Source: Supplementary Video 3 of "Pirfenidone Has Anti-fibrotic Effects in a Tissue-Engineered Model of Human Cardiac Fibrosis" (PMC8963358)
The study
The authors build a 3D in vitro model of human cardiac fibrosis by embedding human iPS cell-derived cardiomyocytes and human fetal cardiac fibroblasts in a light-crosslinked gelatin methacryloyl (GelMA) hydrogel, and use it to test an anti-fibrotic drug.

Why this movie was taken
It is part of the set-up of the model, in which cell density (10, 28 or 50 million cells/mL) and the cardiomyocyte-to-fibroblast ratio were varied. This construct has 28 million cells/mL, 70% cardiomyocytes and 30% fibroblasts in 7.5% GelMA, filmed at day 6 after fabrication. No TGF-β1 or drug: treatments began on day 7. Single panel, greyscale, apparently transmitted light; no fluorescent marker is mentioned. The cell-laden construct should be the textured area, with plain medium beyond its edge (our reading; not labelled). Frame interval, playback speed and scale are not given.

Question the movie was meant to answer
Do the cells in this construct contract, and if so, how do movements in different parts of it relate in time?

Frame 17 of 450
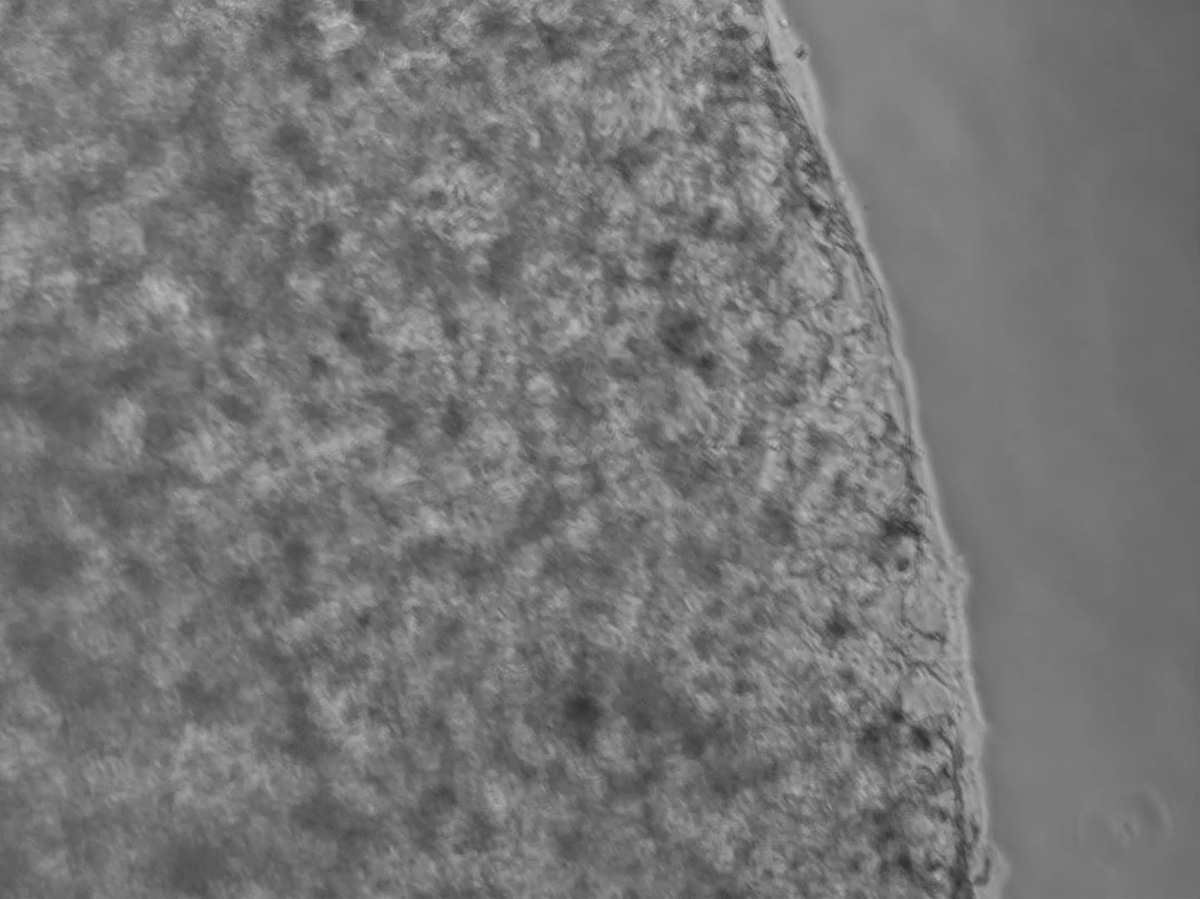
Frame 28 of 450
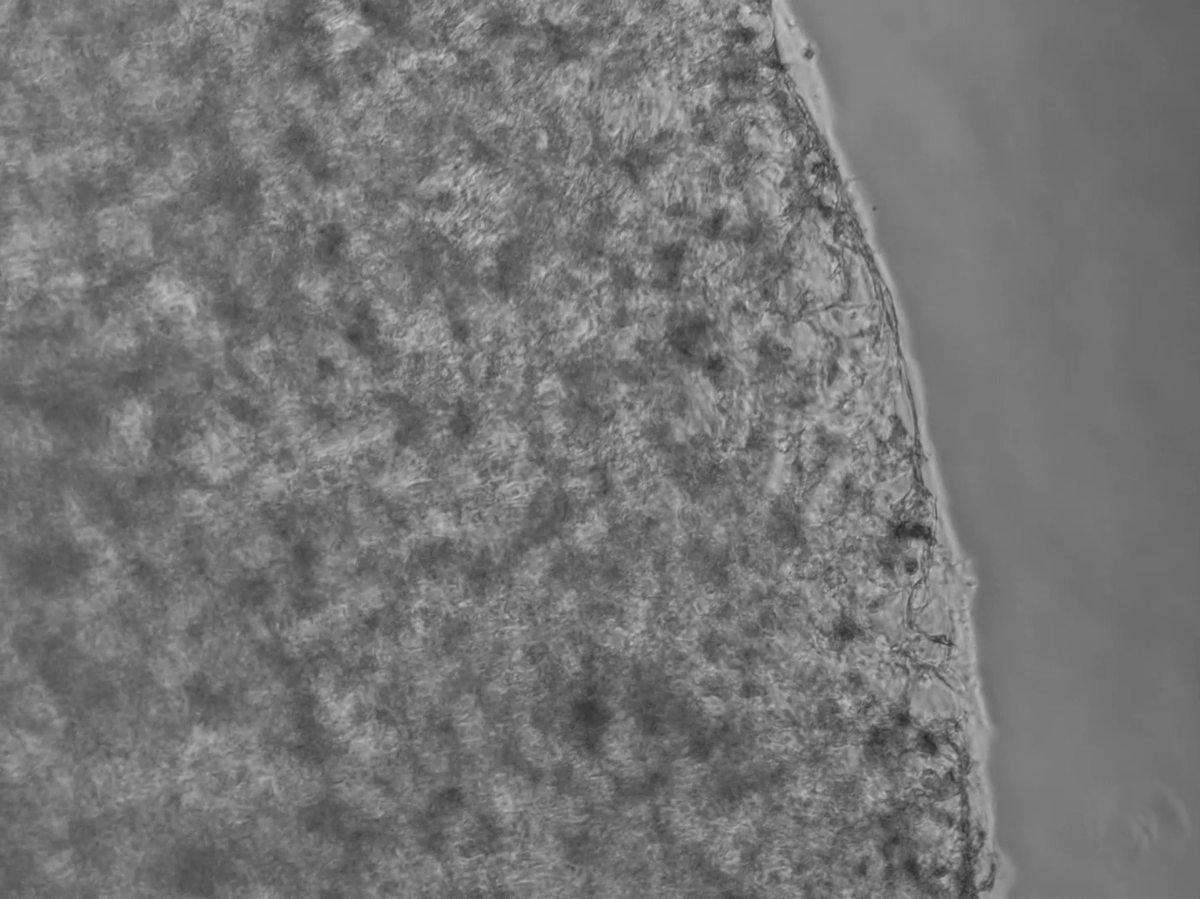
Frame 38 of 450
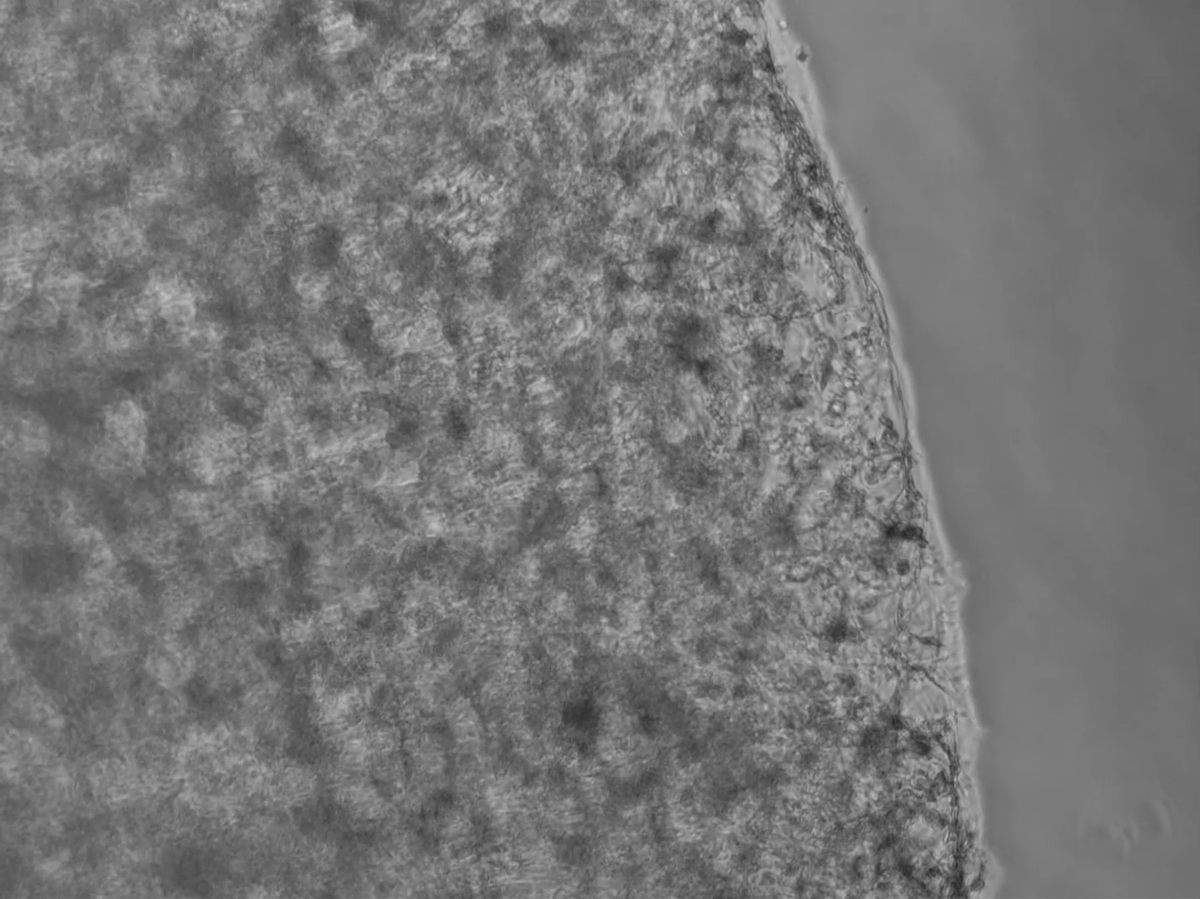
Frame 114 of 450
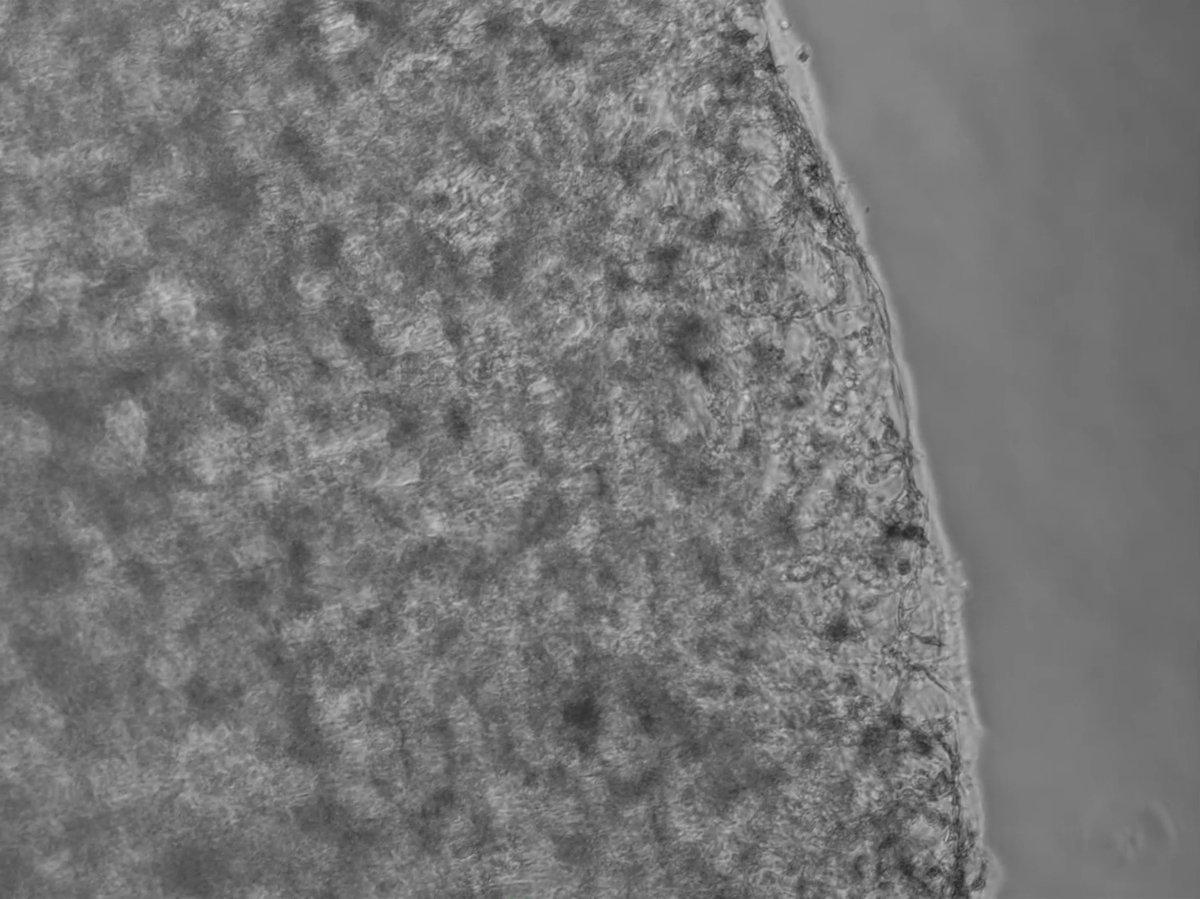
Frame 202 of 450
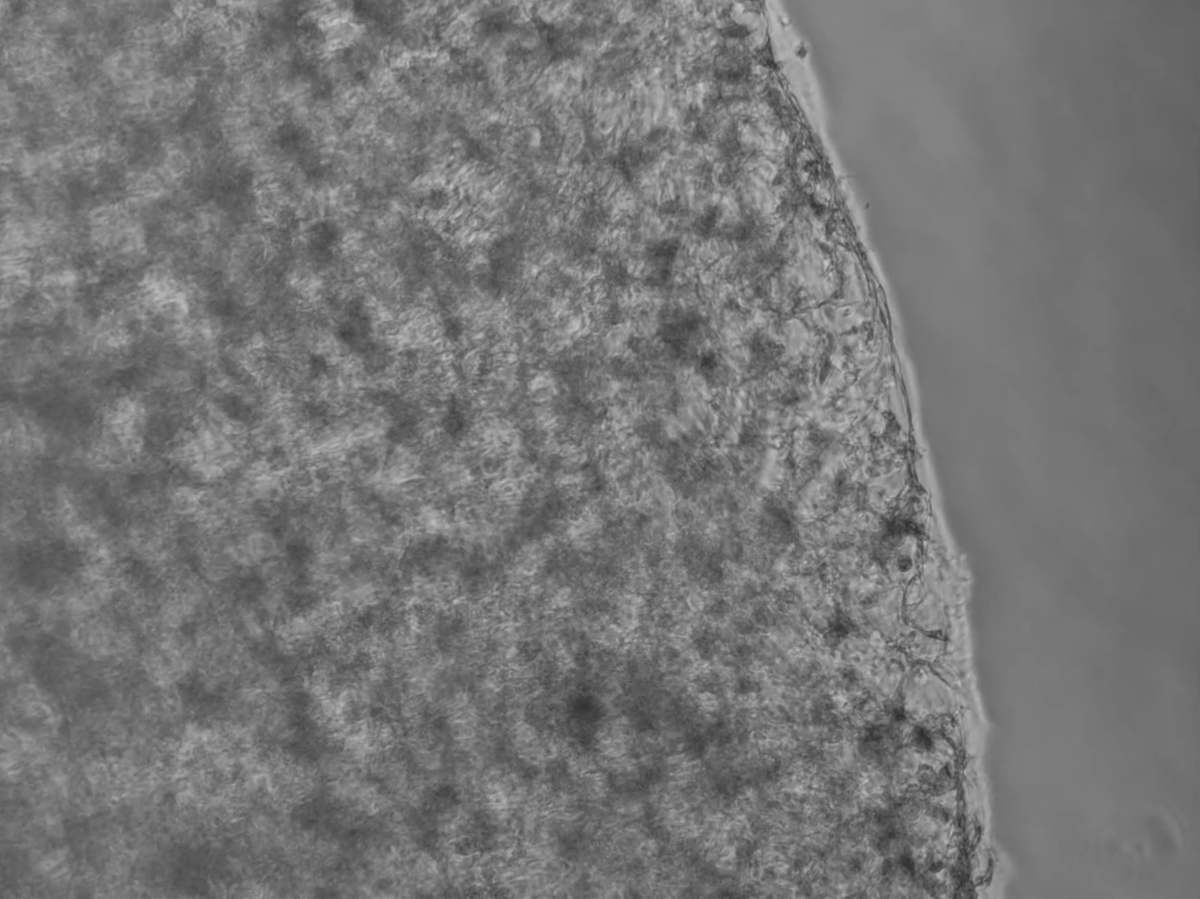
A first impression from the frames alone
The free edge bulges outward on each active stroke instead of being drawn in. Seen: in all 12 cycles the margin swings toward the medium by about two thirds of a rounded cell's width, the far interior follows less, and the visible field lengthens by about 0.6% (measured in the notes). The kymograph shows 12 similar brief outward states separated by longer inward ones. Known: shortening sarcomeres would by themselves draw a free edge inward, and water-filled gel is nearly incompressible. Inference: the strongest shortening may lie along the border, through the thickness or outside the view, so that this region is squeezed or stretched passively. A construct anchored to its base could also tilt. If so, edge displacement would be a poor measure of contractile force, and in part of the construct it would have the wrong sign.

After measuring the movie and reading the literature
Beating heart gel edge swings outward each beat
In all 12 filmed beats the edge of one lab-grown heart gel swung outward, probably because the loose piece shifts or tilts while it contracts, with a slight stretch (about 0.4%) of the part in view, but the cause was not tested.

The first reader saw the free border of a beating cardiac gel swing toward the medium on each stroke. In this one construct that is real: 12 of 12 beats, about 10 native pixels. Deep tissue follows 30-45% as far, and the field lengthens by 0.38-0.45% across the border in all 12. Video 4, also synchronous, swings outward in 14 of 14 detected beats; Videos 1 and 2, described as non-synchronous, show no such swing.

What was not tested comes first. Video 3 has no calcium signal, no depth and no view of the whole construct. The cause, and even which state is active, are inferred.

The likeliest cause is ordinary. Constructs were kept in suspension in non-adhesive wells, and a loose piece that contracts unevenly should shift or tilt. In Video 3 pure translation explains 89-95% of the squared displacement in view, 12 of 12. The calcium movie shows, in another construct, that one margin can move outward while the visible body is shortened: in 6 of 6 beats the body shortens about 0.3-0.7% along each axis, the lower margin moves in by 0.6-0.8 px and the upper margin out by 0.1-0.2 px, rising to 0.66 px on the beat average.

Several results count against it. The upper margin in Video 5 does not move outward during the calcium rise, and is furthest out as calcium falls and the body re-lengthens. That construct is cut by the frame, and its density is not stated. In Video 3 the margin moves two to three times as far as the deepest visible tissue, so stretch contributes much of the margin's own swing, and a gradient continuing out of view could replace whole-body motion. I therefore put shift or tilt as the largest contributor at 65%.

A second phase was missed. Early in each beat the deep interior moves inward while the margin already moves outward, 12 of 12. This fits shortening beyond the view with a yielding rim, but also a change of tilt or shortening through the thickness. Shortening along the border within the view is not supported. Vertical strain and shear follow velocity, suggesting row-by-row camera readout, so timing comparisons between top and bottom of these movies need care.

The paper reports only synchrony; Figures 2 and 4 add no contraction readout. Tensile strain beside a contraction centre is already published (PMC6895104). What is left is one more example, in a free GelMA margin, and the sound but expected caution that edge displacement in a loose construct is not a measure of contraction.

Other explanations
1. STRETCH OR SQUEEZE OF THIS REGION as the main cause (interior shortening beyond the view, or shortening through the thickness): fits the gradient, in which the margin moves 2-3 times as far as deep tissue, 12 of 12. Not excluded, about 25%. Shortening ALONG the border within the view is not supported: eyy at the peak is 0.00 to +0.13%, 12 of 12; an early -0.15% dip follows velocity and may be readout.
2. POLARITY REVERSED, outward = relaxed: exx rises slightly more slowly than it falls, and in Video 5 the upper margin is most outward during calcium decay, both in its favour. Against: the quiet plateau and abrupt onset from the inward state. About 25%. This concerns which state is active, so it overlaps with the others.
3. HINGED TILT ON AN ANCHORED BASE: suspension culture argues against, but the piece may rest on or stick to the dish; cannot be separated from the main explanation.
4. STAGE SHAKE OR CODEC: static medium in Video 4 and no swing in Videos 1 and 2 argue against; under 5%. Focus or depth parallax may contribute to the 0.4%.
5. EDGE HALO: tissue 42 px inside still moves 3.7-4.2, so the swing is not a halo; about 1 px extra in the outermost band could be partly optical.

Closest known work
NEAREST: PMC6895104 (opened, passages read): strain mapping of beating cardiomyocyte tissue; compressive at the contraction centre, tensile on either side; notes the lack of stationary reference frames. Same: one region stretched while another contracts. Left as new: only the outward swing and small stretch at the margin of one free GelMA construct.
PMC7511828 (opened): iPSC-cardiomyocyte sheets, central region may be passively stretched; attached 2D sheet.
PMC5618030 (opened): organoids immobilised in hydrogel to improve optical tracking; direction of edge motion not discussed in passages read.
PMC10965069 (opened): opposing extension and compression within microbundles, simulated through-thickness contraction and passive inclusion; tissue on pillars.
PMC9299844 (opened): multiphasic motion on rigid substrates, simple twitches when detached; 2D.
PMC6224482 (opened): tracking of rigid and non-rigid motion in contracting hearts.
Nine searches found no report of this swing in a free GelMA construct.

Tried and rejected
Rotation in the plane as the main motion: adds 0.6% or less to the variance explained.
Shortening along the border: eyy not negative at the peak in 12 of 12.
Reading Video 4 eyy and shear as a travelling strain wave: both follow velocity.
Circle fit to recover scale: failed.
Thresholded area in Video 5: rises with brightness, rejected.
Ring in Video 3 medium as static reference: it moves.
My first draft said the swing is mostly a shift and called Video 5 a whole-body view; narrowed after the per-beat count and because the construct meets the left border over 43 rows.
First tracking script failed on a library argument; rerun in a check.

